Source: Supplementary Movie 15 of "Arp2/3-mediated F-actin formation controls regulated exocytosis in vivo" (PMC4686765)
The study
The authors use live imaging of Drosophila larval salivary glands, which contain large secretory granules (3-8 µm across) filled with mucin-type cargo, to examine the actin cytoskeleton during secretion at the apical plasma membrane.

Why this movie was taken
It is one of the drug-treatment experiments. An actively secreting gland from a third-instar larva was dissected and kept in culture medium. Cytochalasin D (10 µM), used to block actin polymerization, was added immediately before imaging. Two panels show the two colour channels: left, Lifeact-Ruby (red), a reporter of F-actin; right, Zip-GFP (green), a reporter of non-muscle myosin II. Neither marker labels the cargo or the granule membrane directly. No structures are labelled in the frames. The printed clock runs from 00:00:00 to 00:18:20, apparently hours:minutes:seconds (about 18 min). Scale bar 5 µm. This file appears to be a cropped view; a full-frame version is a separate movie. No untreated gland is shown here.

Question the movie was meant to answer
How are F-actin and myosin II distributed over time in a secreting gland treated with cytochalasin D, and what happens to the secretory granules?

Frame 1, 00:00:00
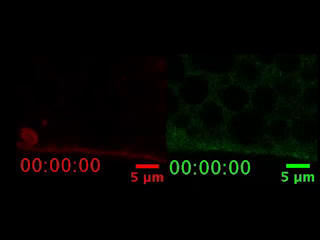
These are secretory cells of the larval salivary gland, packed with mucin-filled granules that they empty into the lumen across the apical membrane. The granules carry no label, but they exclude cytosolic Zip-GFP and so stand out as round voids, many about 4-6 µm wide, with myosin II spread thinly through the cytoplasm between them. Lifeact marks a thin F-actin cortex along the cell edge, with myosin II enriched in a broader band there; this is the apical surface, with the dark lumen beyond it.

In untreated glands, including the companion control movie with the same markers, a fused granule acquires a smooth F-actin coat and then myosin II, and shrinks. Cytochalasin D caps barbed ends and blocks filament growth, so the experiment asks whether fused granules can still build this shell, recruit myosin and empty.

The clock does not start at drug addition: the companion full-frame recording shows that this clip opens about 23 min into imaging, so the drug has had time to act. The cortex is nevertheless continuous, and most granules lack an actin coat, as expected before fusion. One body of about 4 µm beside the cortex is rich in F-actin. In the full-frame recording it is already present at the first time point as an F-actin ring with myosin II, so it is probably a granule that fused and gained its coat before the drug acted. Myosin II is raised around it now but forms no clear ring.

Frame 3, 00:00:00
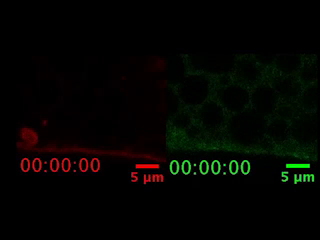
The gland has not visibly changed: the clock still reads 00:00:00, so this is effectively the same moment and says nothing yet about how cytochalasin D acts. The F-actin cortex is still continuous along the presumed apical surface, myosin II remains enriched beside it, and the granules keep their size and places as voids in the cytoplasmic Zip-GFP. The single F-actin-rich body at the cortex is also unchanged, neither shrinking nor gaining a distinct myosin II ring. This is the starting state against which any later loss of cortical actin, new granule coating or granule emptying can be judged.

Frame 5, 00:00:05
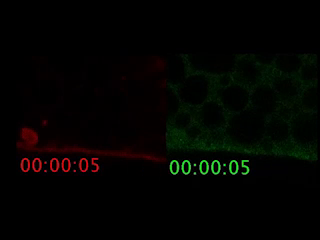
The gland holds its starting state over these 5 seconds. The F-actin cortex is still continuous, myosin II stays enriched in the band beside it, and the granules keep their size and places, so none has visibly fused, gained a coat or emptied. Five seconds is short for a granule cycle: in the companion untreated movie one coat takes about a minute or more to form and contract. Because the cell has already been imaged in drug for some 23 minutes, this quiet start does not reflect slow drug entry; it only means that no granule here is at the fusion step.

The F-actin-rich body at the cortex keeps its width of about 4 µm, its outline and its brightness. It has not shrunk and still lacks a distinct myosin II ring, so contraction is not evident; it is probably an old, stable remnant rather than a granule in the act of emptying.

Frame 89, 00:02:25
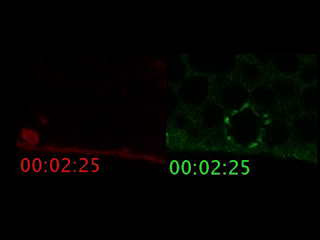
Myosin II is being recruited onto granules in a patchy pattern, without a matching F-actin coat. By about 50 s Zip-GFP appears at a small granule against the cortex. By 1:40 it dots the edge of the much larger neighbouring granule, and those patches brighten through 2:25 into a broken ring with bare gaps. Such localised recruitment suggests these granules have fused, though fusion itself is unlabelled. The spread from small to large granule could mean the large one fused through the small one, whose void is no longer evident, or that each fused separately.

Lifeact still shows a continuous cortex, with only slight local thickening nearby, yet no ring around the large granule. In the untreated companion movie a smooth Lifeact ring is already visible before myosin brightens, so cytochalasin D has probably blocked coat assembly here while older cortical filaments persist. Myosin may be binding sparse actin below detection, or answering a membrane cue: in this gland, Rho1 recruited after fusion activates the formin Dia and Rho kinase in parallel (PMC10501449), so the myosin branch could run without a full coat.

The large granule becomes angular and narrows modestly, from about 8.3 to 7.4 µm between its myosin-marked sides, because the flank nearest the small granule moves inward by almost 1 µm. Myosin thus seems able to pull locally, but the granule has not emptied. The older F-actin-rich body also persists.

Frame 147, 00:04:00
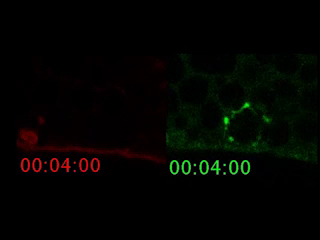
Myosin II on the large granule is gathering into fewer, brighter clusters rather than closing into a shell. Two neighbouring Zip-GFP spots on one flank become a single spot by 3:10. Patches on the side away from the lumen join into a strand whose signal then concentrates at one end, while the patch nearest the cortex fades. By 4:00 the brightest clusters sit at corners of an angular outline, with wide bare stretches between them.

The granule keeps its width, about 7.4 µm, and stays beside the cortex, so myosin is accumulating without emptying it. Lifeact still shows no coat here, and no spots matching the myosin clusters. Probably, without a connected filament network, the motors pull on short remnants and collapse locally instead of tightening the whole surface; myosin filaments could also simply be self-associating on the membrane.

The cortex and the older F-actin-rich body persist, and the body has not clearly shrunk. As the cell had already spent over 20 minutes in drug when this view began, these older filaments must turn over slowly or be capped and stable.

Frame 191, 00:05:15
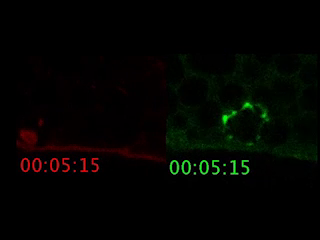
Myosin II keeps building up on the stalled granule, mostly on the half facing away from the lumen, and still does not close into a shell. The flank and far-corner Zip-GFP clusters, separated by a gap at 4:00, become bridged by a thin strand by about 4:25. The strand's flank end then thickens and brightens, while the flank cluster's lumen-ward tail extends and shortens again by 5:15. On the opposite shoulder, a weak patch grows into a brighter, ragged arc. Near the cortex, only small, faint patches persist.

The granule has not narrowed or emptied, and Lifeact shows no matching coat, so added myosin still brings no effective squeezing. The bridging modifies the earlier picture of simple collapse into clusters: myosin assemblies can also link up. They may be pulling on one another through sparse actin below detection, but growth by new recruitment fits too.

The cortex and older F-actin-rich body persist, without clear shrinkage.

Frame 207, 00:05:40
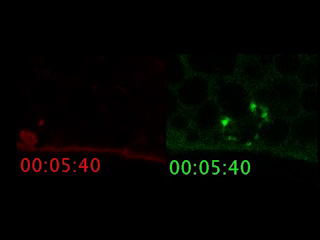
Myosin II's patchy scaffold on the stalled granule breaks apart abruptly. Its Zip-GFP clusters barely move until about 5:30. Within the next 5 seconds the far-corner cluster jumps toward the opposite shoulder, and the flank strand swings inward, then draws into one compact spot by 5:40. A wide bare gap opens between them, while the small patches near the cortex largely stay in place.

Such sudden separation after slow build-up suggests a tense link snapped and its ends recoiled, so these assemblies were probably pulling on each other or on the membrane. The neighbouring void on the side away from the lumen bulges into the gap at once. The stalled granule's own void shrinks toward the cortex and loses contrast, with Zip-GFP inside it rising to about half the cytoplasmic level by 5:40. The granule is therefore narrowing in this plane: its contents may be leaving, either to the lumen or back into the deeper granule, or the granule may be tilting out of focus, though the cortex stays steady.

Lifeact still shows no coat here, while the cortex and older F-actin-rich body persist. Myosin can thus apparently generate force, but locally rather than as an even squeeze.

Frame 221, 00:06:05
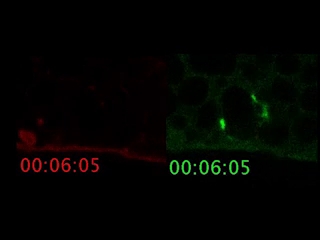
The deeper granule's void now moves into the place of the broken scaffold while the stalled granule's own void fades. Over 25 s the neighbouring void extends gradually toward the lumen between the separated Zip-GFP clusters. The lumen-facing half of the stalled granule meanwhile fills to almost cytoplasmic Zip-GFP level by about 5:50 and is still greyer than the deep part at 6:05, with no sharp line of myosin or cytoplasm between them. A partition that simply opened would have left both halves dark, so the stalled part has probably collapsed or left the focal plane as the deeper one expanded. Compound fusion remains likely: if the two are joined, residual myosin near the cortex could have pushed cargo back into the uncoated deeper part. Without a membrane or cargo marker this stays a guess.

The flank cluster lengthens into a compact bar along the void's edge. The far-corner cluster shifts away from the lumen and stretches, and its thin link to the shoulder arc persists. These changes fit assemblies being carried or stretched by moving membrane. Myosin patches near the cortex weaken by 5:55 and are nearly gone by 6:05, probably through disassembly or movement out of plane.

Lifeact still shows no granule coat; the cortex and older F-actin-rich body persist.

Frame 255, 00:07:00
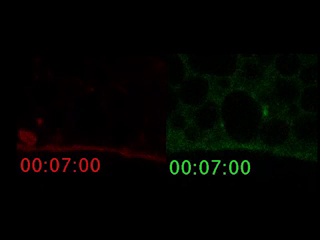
The enlarged compartment is losing its myosin II without having emptied. The flank cluster dims steadily and is only a faint speck by 7:00. The far-corner cluster thins, its link to the shoulder is lost by about 6:45, and the shoulder arc shrinks to one dimmer patch. Cytoplasmic Zip-GFP between granules does not fade in parallel, so bleaching is an unlikely cause. The myosin is probably disassembling or detaching, perhaps as its last actin anchors turn over, though some could have left the focal plane.

As the clusters fade, the greyer lumen-facing part clears by about 6:30 and the void broadens toward the lumen into a smooth oval, with no dividing boundary. Its section, about 55 µm² by 6:20, is close to that of the stalled granule (about 35 µm²) and the deeper one (about 20 µm²) added together. This favours merger with little net cargo loss over simple emptying, though one optical section does not give volume and the membrane remains unlabelled. Local pulling had probably held the outline angular; membrane tension and contents now round it.

Lifeact still shows no coat, while the cortex and older F-actin-rich body persist.

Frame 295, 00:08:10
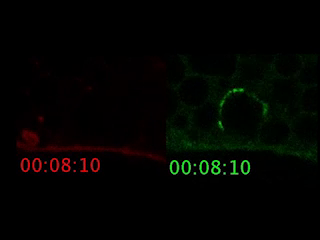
A second wave of myosin II is being recruited onto the enlarged compartment, so the loss seen by 7:00 was a pause between rounds rather than the end of recruitment. Faint Zip-GFP appears at its far end by about 7:25 and on the flank by 7:35. From 7:45 it brightens quickly into a beaded arc, while the remaining shoulder patch strengthens. By 8:10 the arc lines most of the side away from the lumen, leaving the lumen-facing side bare.

The wave begins about 1 to 1.5 minutes after the two voids joined and favours the deeper membrane. This strengthens the case for compound fusion, with the newly added granule membrane probably acquiring a recruitment cue, though membrane remains unlabelled.

Lifeact again shows no matching coat, but one small F-actin speck sits at or very close to the far end where the arc first appears. It was already there before this wave, so a residual patch of actin may help myosin to gather at that point; the rest of the arc has no Lifeact counterpart. The compartment stays wide and rounded, without visible squeezing. Its lumen-facing boundary is less distinct, but emptying is not evident. The cortex and older F-actin-rich body persist.

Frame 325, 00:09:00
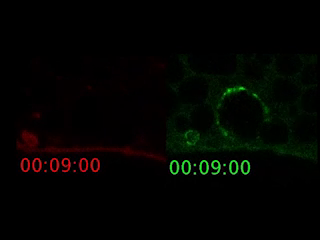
Myosin II is now being recruited onto a second granule, a small one beside the cortex and next to the older F-actin-rich body. Its outline is barely visible at 8:25 to 8:40, gains Zip-GFP spots by 8:50 and is a beaded, nearly complete ring about 3 µm wide by 9:00. The granule has probably just fused, though fusion is unlabelled. Lifeact shows no matching ring, so patchy myosin arrival without a detectable coat is not peculiar to the enlarged compartment. The closer-knit ring may simply reflect less membrane to cover.

On the enlarged compartment, myosin spreads along the flank toward the lumen and fills in the shoulder by 8:40. The flank then thins by 9:00 as signal concentrates at the far end and in a lumen-ward patch, perhaps an early return to clustering. The compartment stays round and is, if anything, slightly wider, so this fuller arc still brings no effective squeezing.

The cortex and F-actin-rich body persist.

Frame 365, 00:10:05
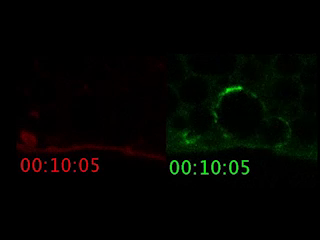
Myosin II now reaches a third granule, while on the two already coated ones it repeats the cycle of build-up and clustering. The new one lies between the enlarged compartment's shoulder and the cortex. A faint Zip-GFP arc outlines its far side by 9:30 to 9:45, reaching the cortex by 10:05, but the side facing the compartment stays almost bare. It may have fused with the cortex or with the compartment.

The small granule's ring brightens quickly to 9:30, then breaks into coarse clumps that crowd its interior by 9:45. By 10:05 these have dimmed to an open crescent. Local contraction may have crumpled this granule, and partial emptying is possible, but its outer width barely narrows before the signal fades; loss from the focal plane could contribute.

On the enlarged compartment, far-end beads merge into one dense bar as the shoulder thins, confirming a return to clustering. It remains wide and round. Lifeact shows no new matching coats, and the cortex and older F-actin-rich body persist.

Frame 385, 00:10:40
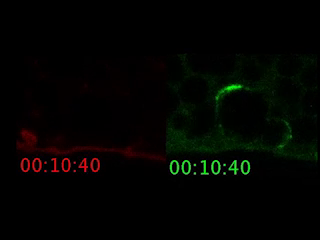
Myosin II on the enlarged compartment completes another round of clustering, and the membrane now deforms locally. Flank beads condense into a short bar by 10:25 to 10:30, while the patch nearest the cortex disappears. By 10:40 the bar is gone, the flank has straightened inward, and a smooth, dense Zip-GFP band wraps the corner toward the far end. The flank myosin was probably pulled into this band, although detachment or a focus shift could also remove it. The opposite shoulder is nearly bare and, if anything, bulges outward, as expected if uneven tension moves cargo sideways rather than out. The compartment remains wide.

The small granule disappears as a separate void. Its myosin crescent, open toward the larger granule just deep to it, fades by about 10:25, and by 10:40 that neighbour's void reaches into its place while cytoplasm fills the rest. The small granule has probably merged with this neighbour, or collapsed so that the neighbour moved in; the crumpled ring seen earlier leaves partial emptying possible. It is therefore a possible exception to the stalled granules, but not a clear one.

The third granule keeps its arc, brightest on the side away from the compartment; the indistinct boundary between them leaves compound fusion possible. Lifeact still shows no matching coats, and the cortex and older F-actin-rich body persist.

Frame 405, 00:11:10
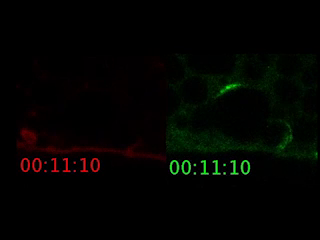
The enlarged compartment appears to take in another neighbour, so uncontracted granules are probably still merging while they fail to empty. At 10:40 a thin Zip-GFP line separated it from the void on its flank. That line is almost gone by 10:45, no clear partition remains by 10:55, and by 11:05 one wide void spans both, as the leftover wedge of cytoplasm near the cortex flattens. The inward-straightened flank noted at 10:40 was therefore probably this shared partition just before it opened. Compound fusion fits best, and in a companion movie with labelled Sgs3-GFP cargo under the same drug, neighbouring granules do join into a large cargo-filled compartment. Displacement or a focus shift remains possible here without a membrane marker.

The corner myosin band loses its flank end and shortens into a compact, dimmer bar, consistent with recoil once the partition opened, plus some detachment. The third granule's arc thickens toward the cortex, where a short Lifeact spur now lies along its base: residual cortical actin or limited new assembly, but no full coat.

The older F-actin-rich body persists, with a rim around a darker centre.

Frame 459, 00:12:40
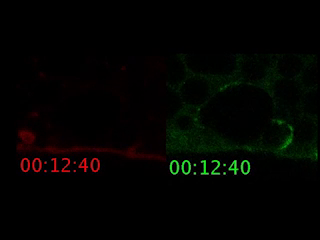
The enlarged compartment is relaxing after its latest merger and beginning to recruit myosin II again. The far-end Zip-GFP bar dims to a faint trace by 11:55, while the tapered flank left by the merger draws in and the compartment rounds into a broad, smooth oval. Membrane tension probably evens out its shape as local pulling fades; it remains far wider than its neighbours, so this is rounding rather than emptying.

From about 12:25, the far-end remnant becomes a thin beaded line and new Zip-GFP specks appear on the flank, clearer by 12:40. They arise where the neighbour joined, roughly 80 to 100 s later, much like the delay after the first merger. This strengthens the case for compound fusion, with added membrane acquiring a recruitment cue.

Myosin on the third granule extends around its deep side toward the compartment and brightens into a fuller crescent, but the granule does not shrink. Lifeact shows no matching coat; the cortex, its short spur and the older F-actin-rich body persist.

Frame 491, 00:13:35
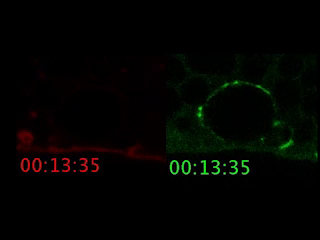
Myosin II is spreading over the enlarged compartment in a third wave, its most complete coat so far. Zip-GFP starts as a short arc at the far end and two flank spots, reaches the opposite shoulder by about 13:10, and by 13:35 forms a thin beaded line around the deep side, with a fainter line down the flank toward the lumen. This even spread suggests a recruitment cue across most of the merged membrane, not only the newly added part I emphasised at 12:40.

The two flank spots brighten and draw closer, so local clustering has begun while recruitment continues. The compartment rounds slightly but stays wide. Lifeact shows at most a barely detectable trace along its deep edge, so sparse actin remains possible.

On the third granule, the crescent thins after 13:25 and concentrates at its two ends: a patch beside the compartment and a dense bar near the cortex. Contraction probably pulled the myosin apart there, without clear emptying. The cortex, spur and older F-actin-rich body persist.

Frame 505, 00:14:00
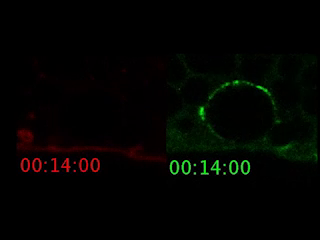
The third granule abruptly loses its myosin-lined outer edge and probably merges with the void on its far side. Between 13:35 and 13:45 the thin Zip-GFP arc joining its two myosin clusters vanishes. By 13:50 one wider dark space extends past where the arc lay, and it persists to 14:00. The cortical bar and the patch beside the enlarged compartment then dim gradually, consistent with myosin detaching once the link between them is lost. Simple recoil or a focus shift could also remove the arc, but the expanding void resembles the earlier mergers. A faint strand still marks a partition from the enlarged compartment, weakening the case that those two have fused.

On the enlarged compartment, the two flank spots coalesce into one dense bar by 13:45 while the opposite shoulder gains myosin, so clustering and recruitment proceed together. The flank draws in slightly, but the compartment stays wide, with no clear emptying. Lifeact still shows no matching coat; the cortex and older F-actin-rich body persist, and the spur is a little fainter.

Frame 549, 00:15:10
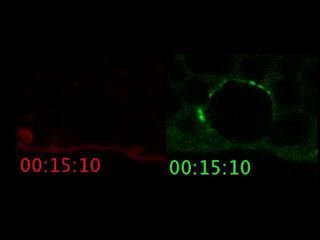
Myosin II on the enlarged compartment is passing its third peak, again thinning and pulling unevenly rather than closing into a shell. The Zip-GFP arc stays beaded along the deep side until about 14:45. Its far-end beads then dim, leaving the brightest signal toward the opposite shoulder by 15:10, and the deep edge straightens into facets meeting at a corner. Local tension probably flattens these stretches, although neighbouring granules pressing on the membrane could contribute. The flank bar stays bright but never bridges the bare gap to the arc, and the thin line running from it toward the lumen fades. The compartment remains wide.

The strand separating it from the third granule's widened void becomes very faint between about 14:35 and 15:10, but the two keep separate, rounded outlines that meet at a narrow contact, so a merger is not shown. About 80 s after its own merger, the third granule's void recruits no new myosin; its outline carries only about the cytoplasmic level.

Lifeact shows at most a trace along the compartment, roughly a tenth of the cortical signal. The cortex and older F-actin-rich body persist, so old filaments still outlast the drug.

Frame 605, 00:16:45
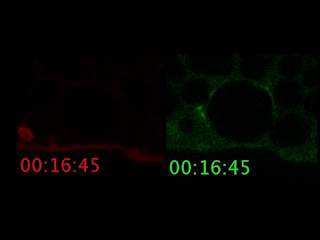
Myosin II is leaving the enlarged compartment again, ending the third round of recruitment without emptying it. The Zip-GFP arc on the deep side dims gradually from 15:25, losing most of its beads, and is only a faint line by 16:45. The flank bar lasts longer, but shortens and fades into two weak specks. Cytoplasmic Zip-GFP stays comparably bright, so disassembly or detachment fits better than bleaching. Without a stable actin network, myosin probably cannot stay anchored for long.

As the myosin fades, the facets and corner soften into a smooth curve while the compartment keeps its width. This supports local myosin tension as their cause more than pressure from neighbouring granules. No new recruitment wave is evident.

The boundary toward the third granule's widened void becomes easier to see by 16:30 to 16:45, as expected if these two compartments remain separate.

Lifeact shows no matching coat; the cortex and older F-actin-rich body persist, the latter with a clear rim around a dark centre.

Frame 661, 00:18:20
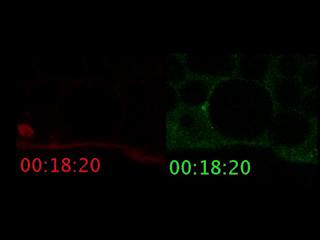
The enlarged compartment ends the movie quiescent, still full-sized and nearly stripped of myosin II. The last Zip-GFP on its deep side fades to about cytoplasmic level. The two flank specks become one small spot by about 17:30, which stays at the junction with neighbouring granules to 18:20, either as a final local cluster or as the one survivor. No new recruitment wave starts, and no merger is evident here. Both mergers of this compartment were followed by a wave within about 100 s, but the third granule's merger near 13:50 has drawn no new myosin in the 4.5 minutes since, so added membrane alone does not reliably restart recruitment.

The boundary between the compartment and the third granule's widened void grows clearer to the end, so the two have stayed separate.

Lifeact shows at most a trace around the compartment. The older F-actin-rich body keeps a rim until about 17:50 and then looks more evenly filled, probably a change of plane; it persists with the cortex. Overall, under cytochalasin D these granules still recruit myosin II, but without a detectable F-actin coat it clusters, pulls locally and detaches, with no clear emptying of the main compartment. An untreated companion movie shows the contrasting outcome, a smooth actin coat followed by shrinkage, but it is a different gland.

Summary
Salivary gland cells store mucin in large granules and release it across an actin-lined apical membrane. In untreated glands, fused granules gain an actin coat, then myosin II, and squeeze out cargo. The companion full-frame recording shows that this clip begins about 23 minutes into imaging with cytochalasin D. Myosin II gathered on a granule about 7 µm wide from about 1:40 as a broken ring, drew one flank in slightly, clustered (4:00–5:15), then snapped apart (5:30–5:35). The granule's void faded as a deeper neighbour's expanded into its place, and by 6:20 one compartment had about their combined section. It lost its myosin by 7:00. A second wave (7:25–9:00) also clustered; another apparent merger followed (10:45–11:05), then a third wave (12:25–15:10) that faded by 18:20. The compartment ended smooth and about 12–13 µm wide. A small granule gained a myosin ring at 9:00 and vanished by 10:40, merging with a neighbour or collapsing; a third carried a crescent from about 9:30 to 13:35, then apparently merged with a void beside it (13:45–14:00). The F-actin cortex and one older F-actin-rich body persisted throughout.

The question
Partly answered. F-actin stays in the cortex and older body, but granules that recruit myosin II show no clear Lifeact coat (5:15, 9:00, 12:40): around the enlarged compartment Lifeact reaches about a tenth of the cortical signal, whereas in the companion untreated movie the coat becomes about twice as bright as the cortex and the granule shrinks from about 7 to 5 µm. Under the drug, myosin II arrives as patches, beaded arcs or crescents, clusters and detaches, sometimes repeatedly. The main granule enlarges, apparently by merging, and remains full-sized rather than clearly emptying (0:00 versus 9:00, 12:40 and 18:20). Companion movies support this: with cytochalasin D and labelled cargo, granules join into a large filled compartment, and latrunculin A also gives myosin-lined, enlarged granules without an actin coat. This fits a need for organised actin to make myosin contraction productive. Fusion and cargo release are still inferred here from unlabelled voids, the small granule's fate is uncertain, and the control is a different gland.

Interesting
Myosin II reaches granules without a detectable actin coat (5:15, 9:00). In this gland Rho1 activates formin and Rho kinase in parallel after fusion (PMC10501449), and in dividing fly cells Rho can bring myosin to the cortex independently of F-actin (PMC1762308), so a membrane cue is plausible. Sparse actin is not excluded: a small Lifeact speck lay where the second wave began. Image a Rho-activity sensor with a more sensitive actin probe, and test Rho-kinase inhibition with the drug present.

Myosin waves began within about 100 s of both mergers of the main compartment, but none followed the third granule's merger in 4.5 minutes. Newly added membrane might restart recruitment, or the waves may be an intrinsic cycle of about five minutes. Confidence is low. Membrane and cargo labels would confirm mergers; many granules would show whether waves occur without them.

The cortex and older body survive to about 42 minutes of the full recording, where the body begins as an F-actin ring with myosin, probably a granule coated before the drug acted. This suggests slow turnover or capped, stable filaments, although cortical Lifeact dims by about a fifth during this clip. Photobleaching Lifeact alone could mislead because the probe exchanges; photoactivatable actin, with and without drug, would measure filament turnover.

